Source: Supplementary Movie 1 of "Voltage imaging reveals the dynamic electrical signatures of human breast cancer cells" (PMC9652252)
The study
The authors image membrane voltage optically in many cultured human breast cells at once, with single-cell resolution, using a voltage-sensitive dye, and compare cancer lines with a non-tumorigenic line and drug treatments.

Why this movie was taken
It is an example recording of MDA-MB-231 cells, a human triple-negative breast cancer line, grown as a monolayer on collagen-coated glass; no drug is mentioned. The dye, di-4-AN(F)EP(F)PTEA, sits in the outer membrane and is excited alternately by blue and green light. Left: raw fluorescence in the blue-excited channel, showing the stained cells. Right: the same field as the pixel-by-pixel blue/green ratio relative to baseline (ΔR/R0), smoothed; darker means hyperpolarisation, lighter means depolarisation. Changes slower than about 0.01 Hz are filtered out, and the ratio shows relative, not absolute, voltage. Movement, debris and dying cells can also alter the signal. Imaged at 5 frames/s with a ×25 objective; said to play at 25 frames/s (5x real speed), but many file frames are repeats. No clock or scale bar is visible.

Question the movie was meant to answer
Does membrane voltage change over time in individual cells, and if so in which cells, in which direction and for how long?

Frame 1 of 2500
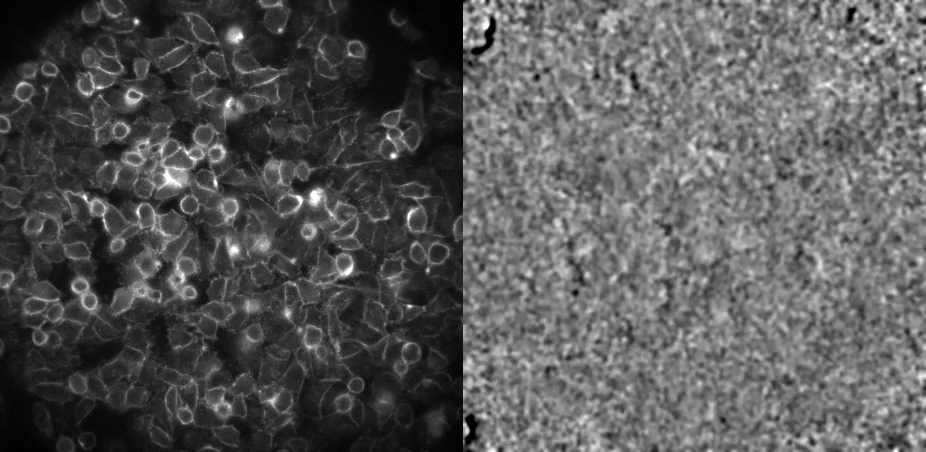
These MDA-MB-231 cells form a crowded, uneven sheet. Many are spread and angular, others are rounded, and each is outlined by dye in its outer membrane. The rounded cells may be loosely attached, dividing or dying, and the brightest clumps are probably piled-up or damaged cells with extra dye-laden membrane.

Each cell's voltage reflects a balance between pumps, which maintain ion gradients, and channels, which let ions leak down them. Opening potassium channels pulls the membrane negative, while sodium, calcium or chloride currents can push it the other way. In other work this line rests rather depolarised, at tens of millivolts negative, and expresses voltage-gated sodium channels and calcium-activated potassium channels. With a high-resistance membrane, opening even a few channels could shift a cell's voltage noticeably. The dye responds to the membrane's electric field, so the ratio map asks whether such shifts occur spontaneously, and whether cells act alone or together.

For now, the population looks electrically quiet relative to its own baseline: no distinct cell-shaped patch stands out from the fine grain, which is noise, strongest where staining is weak. This does not mean that the cells share one voltage, because steady differences between them are invisible here.

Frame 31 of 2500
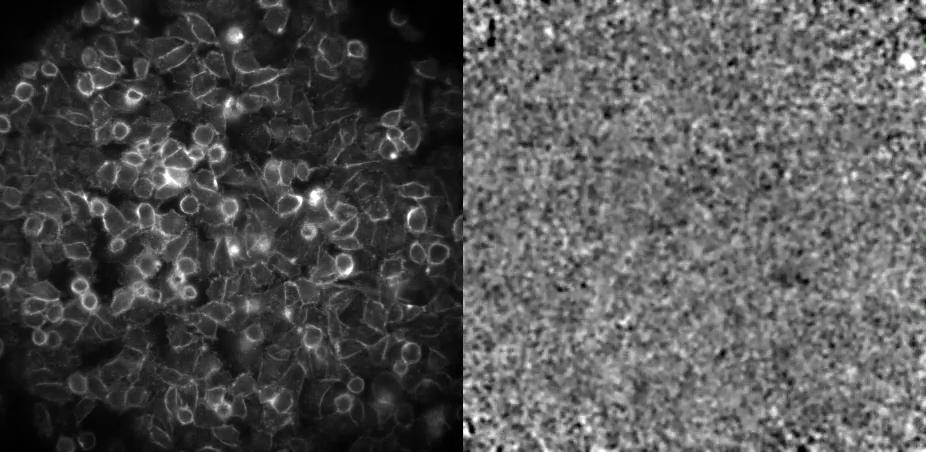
One cell may be starting to hyperpolarise: a faint, roughly cell-sized dark patch appears beside the brightly stained rounded cell right of centre, and it is still there at the end of the interval. Its persistence sets it apart from the flickering grain, but it is weak and its edges don't yet follow a cell outline. The dye image shows no matching movement or change in shape there, which favours voltage over displacement. If it is real, an outward current, probably through potassium channels, is outweighing the cell's depolarising leak. Calcium-activated channels are one candidate, but calcium isn't measured here.

The intense light spot that appears near the sparsely stained upper right edge is less convincing as depolarisation. It is compact and saturated and has no clear cell beneath it, so drifting debris is more likely.

The rest of the sheet stays quiet, so any change so far is confined to a single site rather than shared by neighbours.

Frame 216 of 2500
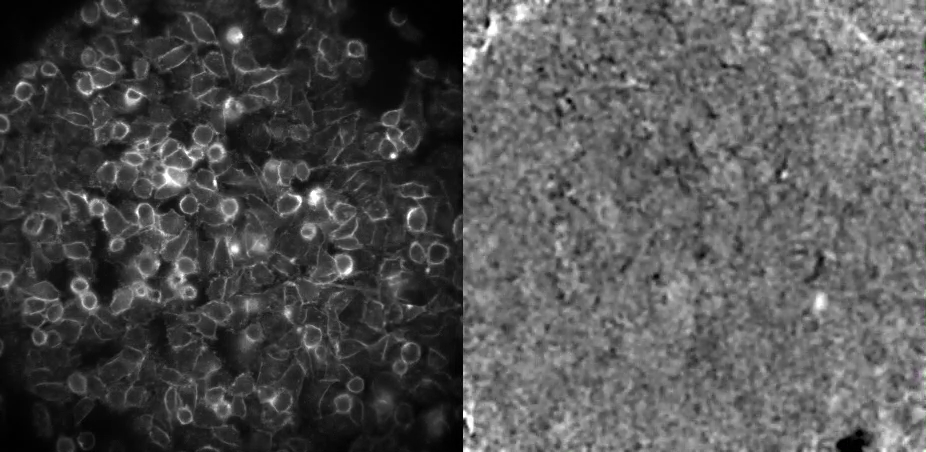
A cell near the centre of the MDA-MB-231 sheet gives the first clear hyperpolarisation. About 13 s into this interval at the stated speed, a dense dark patch fills the area of one blurred, probably taller cell. It reaches the bottom of the display range within about 1–2 s, stays there for about 4 s and is gone a second or two later, while the dye image holds still. Its neighbours stay at baseline, so the cell acts alone. A fast, reversible swing like this would suit potassium channels opening and then closing in a high-resistance membrane; which channel is a guess.

The possible hyperpolarisation beside the brightly stained rounded cell fades within about 6 s. A faint light patch later comes and goes at nearly the same site, too weak to call a depolarisation.

The compact light spot glides steadily across many cell boundaries without changing the stained sheet, which supports drifting debris and argues against a depolarising wave. By the end, thin dark lines trace many cell edges, suggesting slight movement or refocusing. A dense dark patch also appears over a dim, outlined cell at the poorly stained lower right margin. It stays put, so it may be a second hyperpolarisation, though weak staining makes it less secure.

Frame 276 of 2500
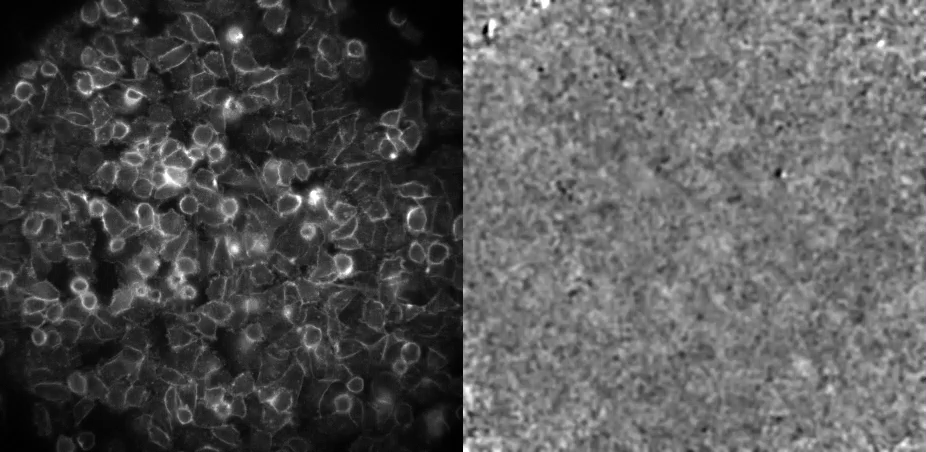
One rounded, well-stained MDA-MB-231 cell left of centre, just below the crowded bright cluster, hyperpolarises sharply and then unevenly. A strong dark patch about the size of that cell appears within about 1 s at the stated speed and lasts about 2 s, while the dye outline keeps its place and shape. The site is briefly light about a second later, then turns weakly dark again for most of the rest of the interval. Neighbouring cells don't follow, so the cell seems to act alone.

The first swing would suit a brief burst of potassium channels opening in a high-resistance membrane; the weaker return suggests some stay open or reopen. The light moment between them is too short to come from the slow-signal filter, so partial repolarisation with overshoot, or a small movement of this rounded cell, is likelier.

The dark patch at the lower right margin vanishes within about 2 s, having lasted about 5 s in all without moving. That favours a real hyperpolarisation of the dim cell there, although weak staining keeps it uncertain. The gliding spot keeps drifting and fades, still behaving like debris.

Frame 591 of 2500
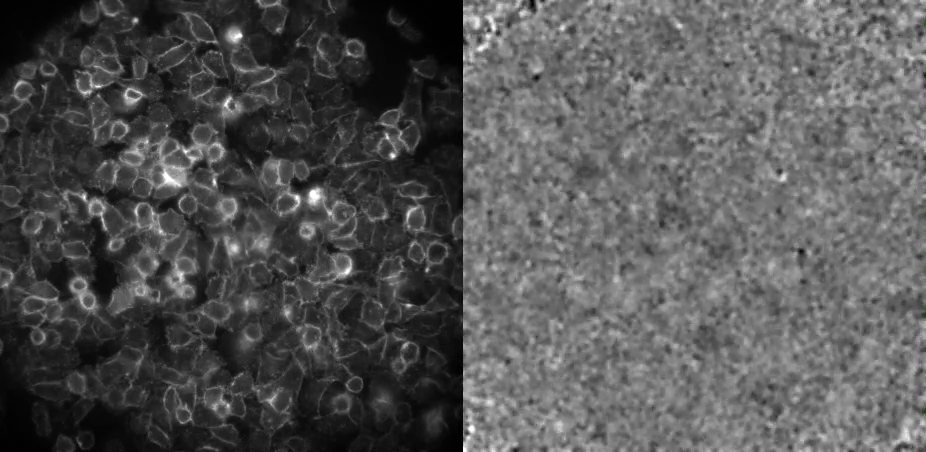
Three MDA-MB-231 cells now hyperpolarise in overlapping but unmatched bursts. The rounded cell left of centre goes first: it darkens as a filled disc on its outline, then recovers slowly over more than 20 s at the stated speed. About 7 s after it starts, the blurred central cell goes strongly negative for about 3–4 s. As that event ends, an outlined cell just below centre, left of the midline, turns intensely dark across an angular area matching its body. It takes about 2 s to reach full depth, stays there for about 9 s and recovers within another 3 s, while the dye image holds still.

Potassium-channel opening followed by closure would explain these reversible swings; calcium-activated channels remain a guess. The different durations imply that channel activity is set within each cell rather than passed around the sheet.

The central cell bursts strongly again about 20 s after the outlined cell has recovered, for about 4 s. Such recurrence at one site argues against random grain. A cell beside the brightly stained rounded cell also darkens weakly during the outlined cell's burst. The rest of the sheet stays near baseline, with no spreading wave.

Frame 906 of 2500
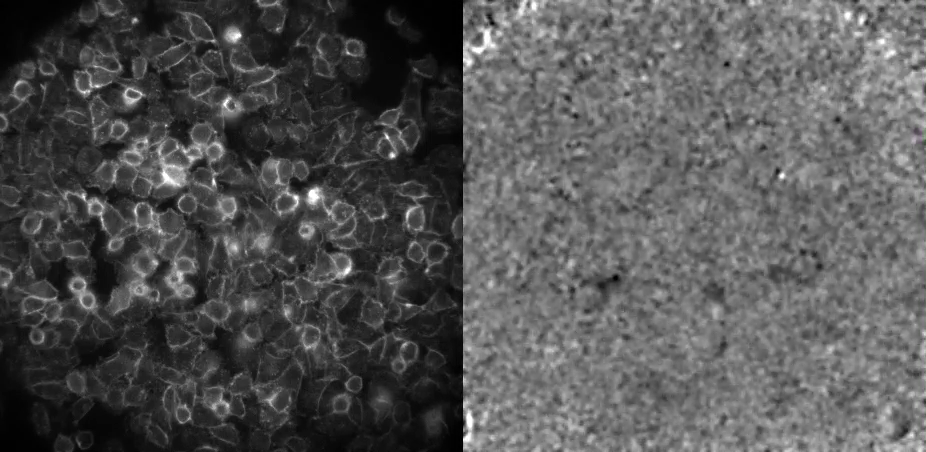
Hyperpolarisation appears in several MDA-MB-231 cells in turn, and the central cell keeps recurring. It darkens moderately near the start, strongly for about 3 s at the stated speed some 25 s later, and strongly again for about 3–4 s near the end. Its bursts are irregularly spaced, which suggests a cell that repeatedly opens potassium channels without a fixed rhythm.

Between its first two bursts, a small flat cell low in the sheet, just right of the midline, goes strongly negative for about 5 s. Its dark patch fills the cell without visible movement of the outline. A site below centre then stays weakly dark for about 15 s, a cell among the small rounded ones left of centre darkens weakly for several seconds, and the outlined cell below centre darkens faintly.

Near the end, another cell among the small rounded ones goes strongly negative within a second of the central cell's last burst. The central cell recovers first; the rounded cell is still dark at the end, so the two may share a trigger, but nothing shows signals passing between them. The faint patches below centre and near the bright rounded cell are too weak to count as events.

A cell left of centre lightens briefly, as in depolarisation, but dark lines trace nearby cell edges then, so movement could produce it.

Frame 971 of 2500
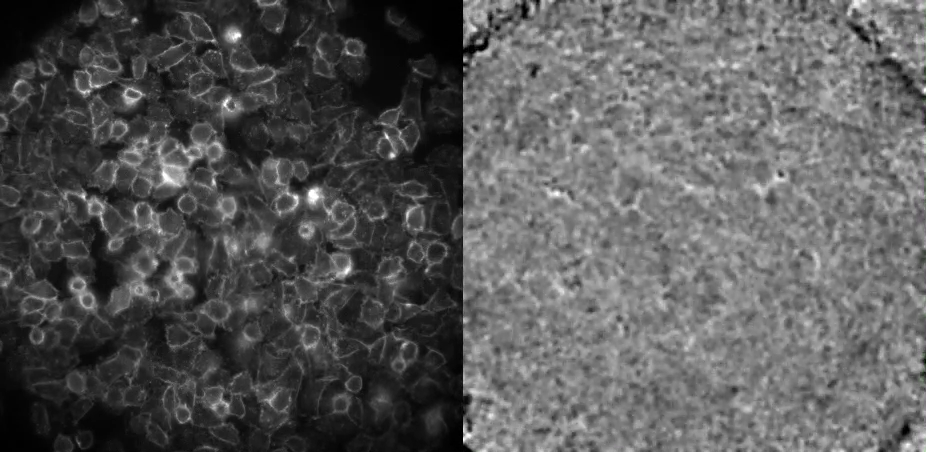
The hyperpolarised cells return towards baseline, and the MDA-MB-231 sheet passes through a mostly quiet spell. The cell among the small rounded ones left of centre recovers gradually, its dark patch sinking into the grain over the first several seconds at the stated speed. It therefore fell fast and is recovering slowly, as if many potassium channels opened nearly together and then closed a few at a time. The faint patches below centre and near the bright rounded cell lose their cell-sized form sooner.

A faint, elongated light patch then appears just right of the midline, below centre, and soon fades. It could be a brief depolarisation, but it barely exceeds the noise.

By the end, thin light lines trace many cell borders at once and the edges of the illuminated field darken. This indicates a slight shift or refocusing, not shared depolarisation, which would fill whole cells. The small paired light and dark spot above the bright rounded cell flips its orientation, probably a jiggling dye-laden fragment. No cell starts a new burst here, so activity looks intermittent.

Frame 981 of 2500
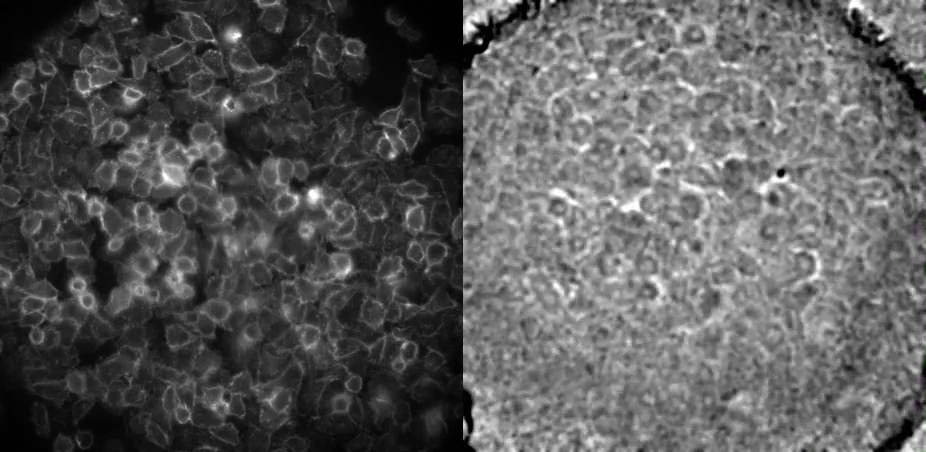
The MDA-MB-231 sheet shows no convincing change in voltage here; instead, the whole layer probably shifts slightly or goes out of focus. Over about 2 s at the stated speed, light rims and crescents strengthen steadily around many cells at once, mostly in the upper and middle sheet, while several cell interiors darken. A cell this small should be nearly isopotential, because current spreads across its membrane in well under a millisecond. A real voltage change would therefore shift its rim and centre the same way, not in opposite directions.

The rounded cells show the pattern most clearly, probably because they stand taller and have steep, bright edges that react strongly to focus. The dye image also becomes slightly hazier, and the field's edge darkens further.

Some darker interiors, such as one just left of the bright rounded cell, could hide true hyperpolarisation, but voltage can't be separated from movement here. This stretch is therefore not evidence that the cells fire together.

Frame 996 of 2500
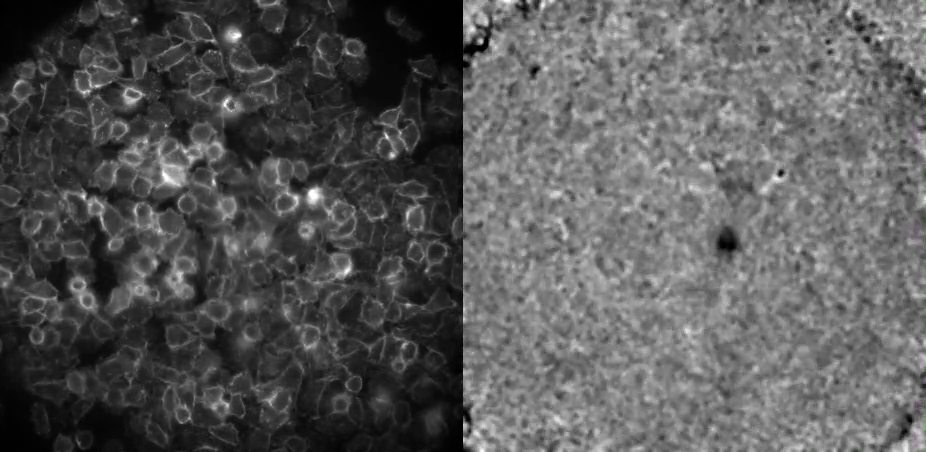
One cell near the centre hyperpolarises sharply while the rest of the MDA-MB-231 sheet settles back to baseline. Its dark patch is absent at first, emerges faintly about midway and becomes intense within roughly 1.4 s at the stated speed. The patch is compact and filled, lies over a blurred cell whose dye image barely changes, and strengthens as the light rims elsewhere fade, so refocusing is an unlikely cause.

This is probably the cell that darkened repeatedly earlier, which would support recurrent activity in particular cells. Opening of potassium channels fits. A small cell's membrane usually charges within tens of milliseconds, so a rise lasting about a second would suggest progressive channel opening, perhaps driven by calcium, rather than slow charging.

A weaker dark area appears above it, near the bright rounded cell. It could be a second cell hyperpolarising, but its outline is too vague to show coupling. The fading of rims across the layer supports the earlier reading of a temporary shift.

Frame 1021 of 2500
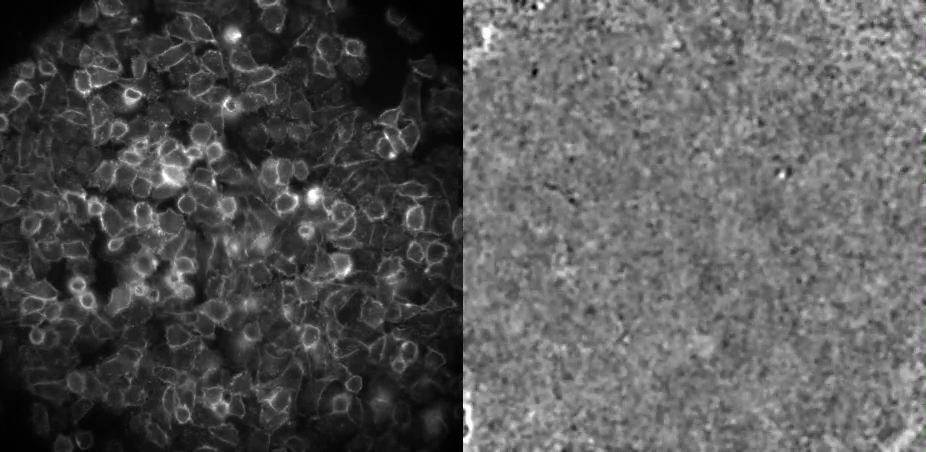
The central cell's hyperpolarisation ends almost as quickly as it began, and the MDA-MB-231 sheet returns to baseline. Its dark patch is much weaker after about 0.8 s at the stated speed and lost in the grain by about 1.6 s, while the cell's dye image holds still. With the earlier rise, the event lasts about 2–3 s, a transient blink rather than a new resting state. Potassium channels probably close and the depolarising leak pulls the membrane back. The intermediate stage would suit channels closing over about a second, perhaps as calcium is cleared, although smoothing could stretch it. No clear light rebound follows, so there is no sign of overshoot.

The vague dark area above vanishes sooner, alongside the last light rims, so it was more likely leftover movement than a second cell responding. Late on, the area around the bright rounded cell darkens faintly, but too little to count as an event. No neighbour takes over, which again favours cells acting independently.

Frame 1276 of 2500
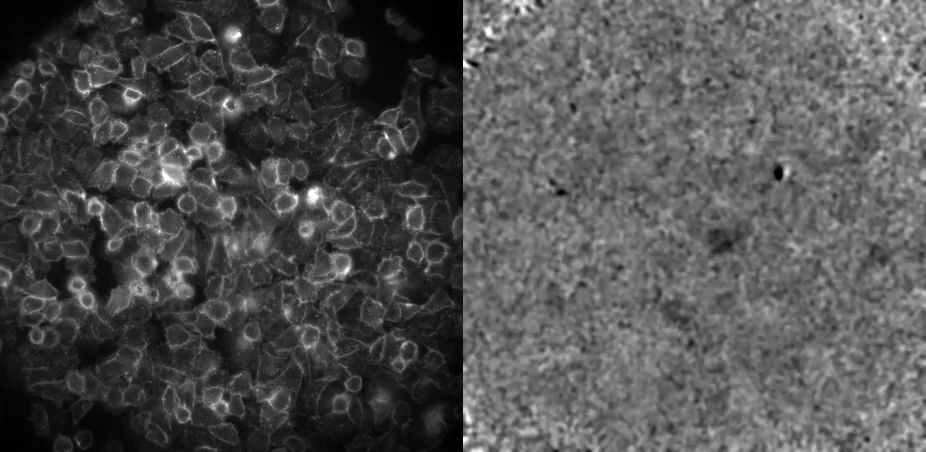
Hyperpolarising bursts return in this MDA-MB-231 sheet, and two neighbouring cells go negative together. After a brief, weaker dip in the central cell, the small flat cell low in the sheet hyperpolarises for about 7 s at the stated speed. As it recovers, two dark lobes joined by a narrow bridge appear below centre, left of the midline, over what look like two adjacent outlined cells, while the stained membranes hold still. Both lobes fall, peak and fade in step over about 3 s. Gap junctions, a shared signal such as ATP or calcium, or one two-lobed cell could explain this. In other work the parental line passes little dye between neighbours (PMC7991056), so strong coupling would not be expected everywhere. This weakens the case for strictly independent cells, at least locally.

About 16 s later a small rounded cell left of centre goes strongly negative for several seconds. Before it recovers, the central cell bursts strongly for about 4 s, and the outlined cell beside the former pair follows about 2 s after it for about 10 s. It is the cell that gave the long burst earlier. These cells are well apart, with quiet cells between them, so chance overlap is possible. The central cell darkens again at the very end.

A pale patch high in the sheet, seen alongside the pair and returning later, may be depolarisation, but its cell outline is unclear.

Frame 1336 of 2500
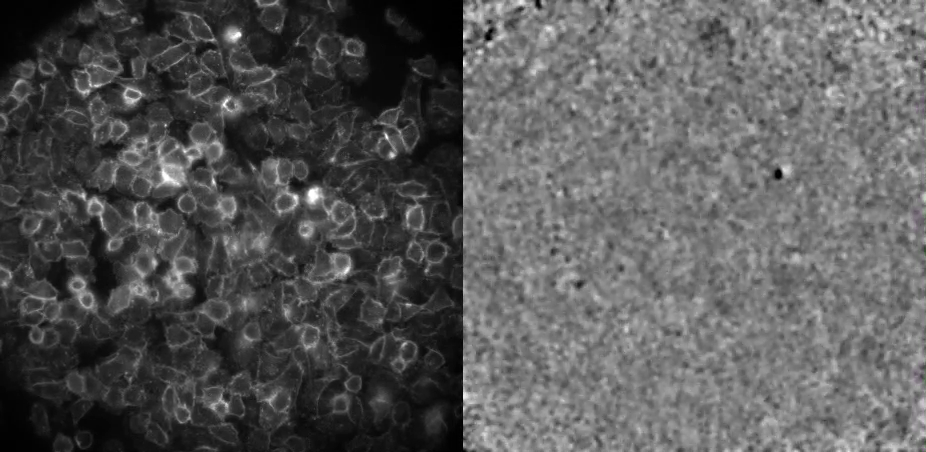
The central MDA-MB-231 cell completes another hyperpolarisation. Its patch is slightly darker after about 2 s at the stated speed, weaker by 4 s and gone by 6 s, while its dye image holds still. This burst is about as long as the one some 13 s before it, though shallower, and longer than its briefest events, so the same cell produces bursts of variable depth and length. Potassium channels probably open in different numbers and for different times, perhaps as local calcium varies.

As it recovers, a small rounded cell near the left edge of the lower sheet darkens. It is at baseline in the views 2 s either side, and the distance suggests chance rather than coupling.

A dark patch then appears at the sheet's upper edge, intensifies and weakens within about 6 s. Its centre shifts inward, so it could be drifting material or adjacent cells in turn, and isn't a secure event.

Below centre, the outlined cell recovers and its site later lightens briefly, perhaps depolarising or showing filter rebound.

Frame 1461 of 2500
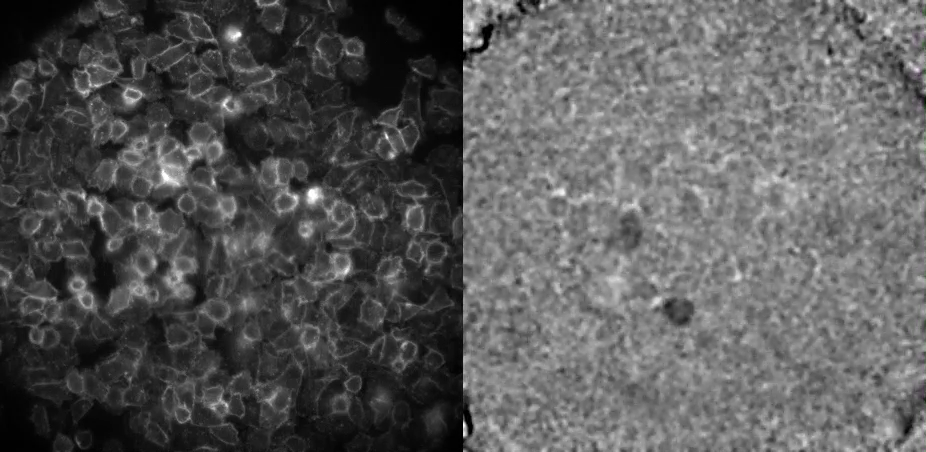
Two MDA-MB-231 cells hyperpolarise at about the same time but recover differently. The outlined cell below centre, left of the midline, starts first, about 37 s after its previous burst began at the stated speed; its filled dark patch covers the cell body. The repeatedly active central cell follows about 2–3 s later and goes about as deep. Neither shows matching movement in the dye image. The central event lasts only about 4 s. The outlined cell stays negative for about 12 s, fluctuating, and is weaker but still dark at the end. Its potassium channels probably stay active longer, as in its earlier bursts, perhaps because calcium remains raised. The overlapping onset could reflect a shared trigger or chance; unequal durations argue against tight electrical coupling.

The patch at the sheet's upper edge keeps gliding inward and downward across many cells at a steady pace, so it is now best read as drifting material, not cells activating in turn. The dark area left of centre at the end lies on that path. Thin light rims then return across the sheet with darkening at the field's edge, again suggesting movement or refocusing rather than shared depolarisation.

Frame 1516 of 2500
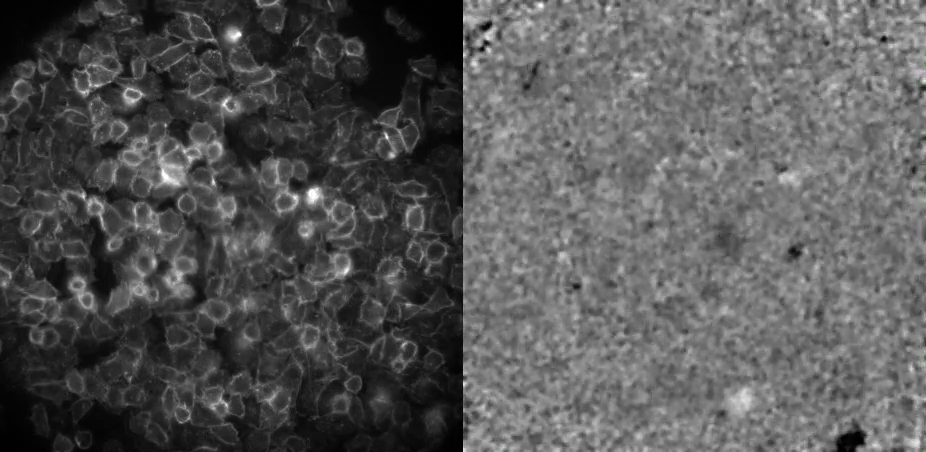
The repeatedly active central MDA-MB-231 cell hyperpolarises again, while a distant cell probably depolarises. The central patch is faint at first, intense about 2 s later at the stated speed and faint again after another 2 s, with no matching movement in the dye image. This rise and fall resembles its earlier bursts, supporting a cell that repeatedly opens and closes potassium channels, though its trigger remains unknown.

Low in the sheet, just right of the midline, the small flat cell that went strongly negative earlier turns light within about 2–3 s and stays light to the end of the interval. It is the best depolarisation candidate so far: probably an inward current opening or potassium channels closing. No dark patch precedes it closely, and a filter that removes only slow drift should not create so abrupt a step. Opposite polarity and distance argue against a signal driving both cells the same way.

The long-lasting hyperpolarisation of the outlined cell ended within about 2 s. The gliding dark patch slows and disappears, still favouring drifting material. A saturated dark patch returns over the dim, outlined cell at the lower right margin, at the site of the early event there, and holds its place, so it too is probably a hyperpolarising cell.

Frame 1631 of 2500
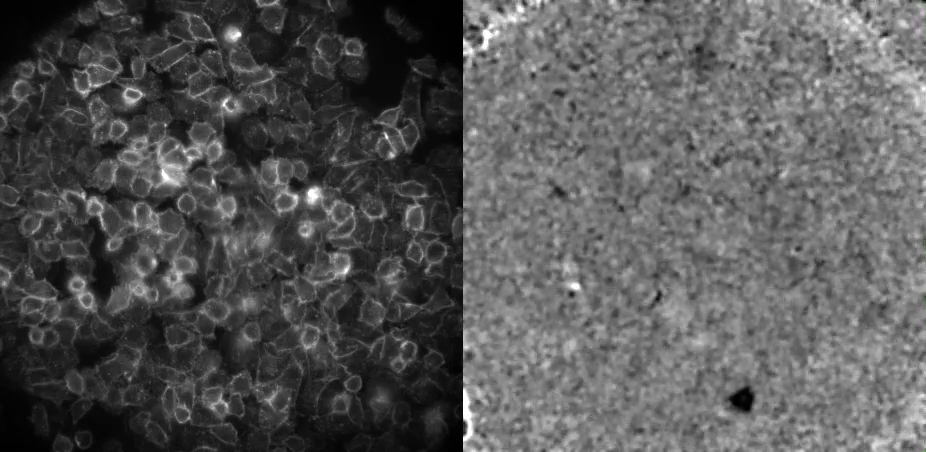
The low-lying MDA-MB-231 cell just right of the midline swings from apparent depolarisation to strong hyperpolarisation. Its light patch persists for about 9 s at the stated speed, then drops back within about 2 s. The same cell dips sharply negative about 4 s later, partly relaxes to a moderate dark level for about 6 s, and becomes intense by the end. Both phases fill a similar roughly triangular area without visible movement, favouring real voltage change in one cell.

Depolarisation could have led to a calcium rise that then opened potassium channels, but calcium isn't measured. The light phase begins and ends within seconds, which slow baseline removal should not produce, though its exact level relative to rest stays uncertain.

An outlined cell near the upper edge also hyperpolarises. It starts at about the time of the lower cell's first dip, becomes intense about 3 s later, stays put and is still moderately dark after about 8–9 s, as the lower cell deepens. Their distance and divergent courses favour separate events. The dim cell at the lower right margin recovers early in the interval. The central cell remains quiet, while edge lightening at the end suggests slight movement or refocusing.

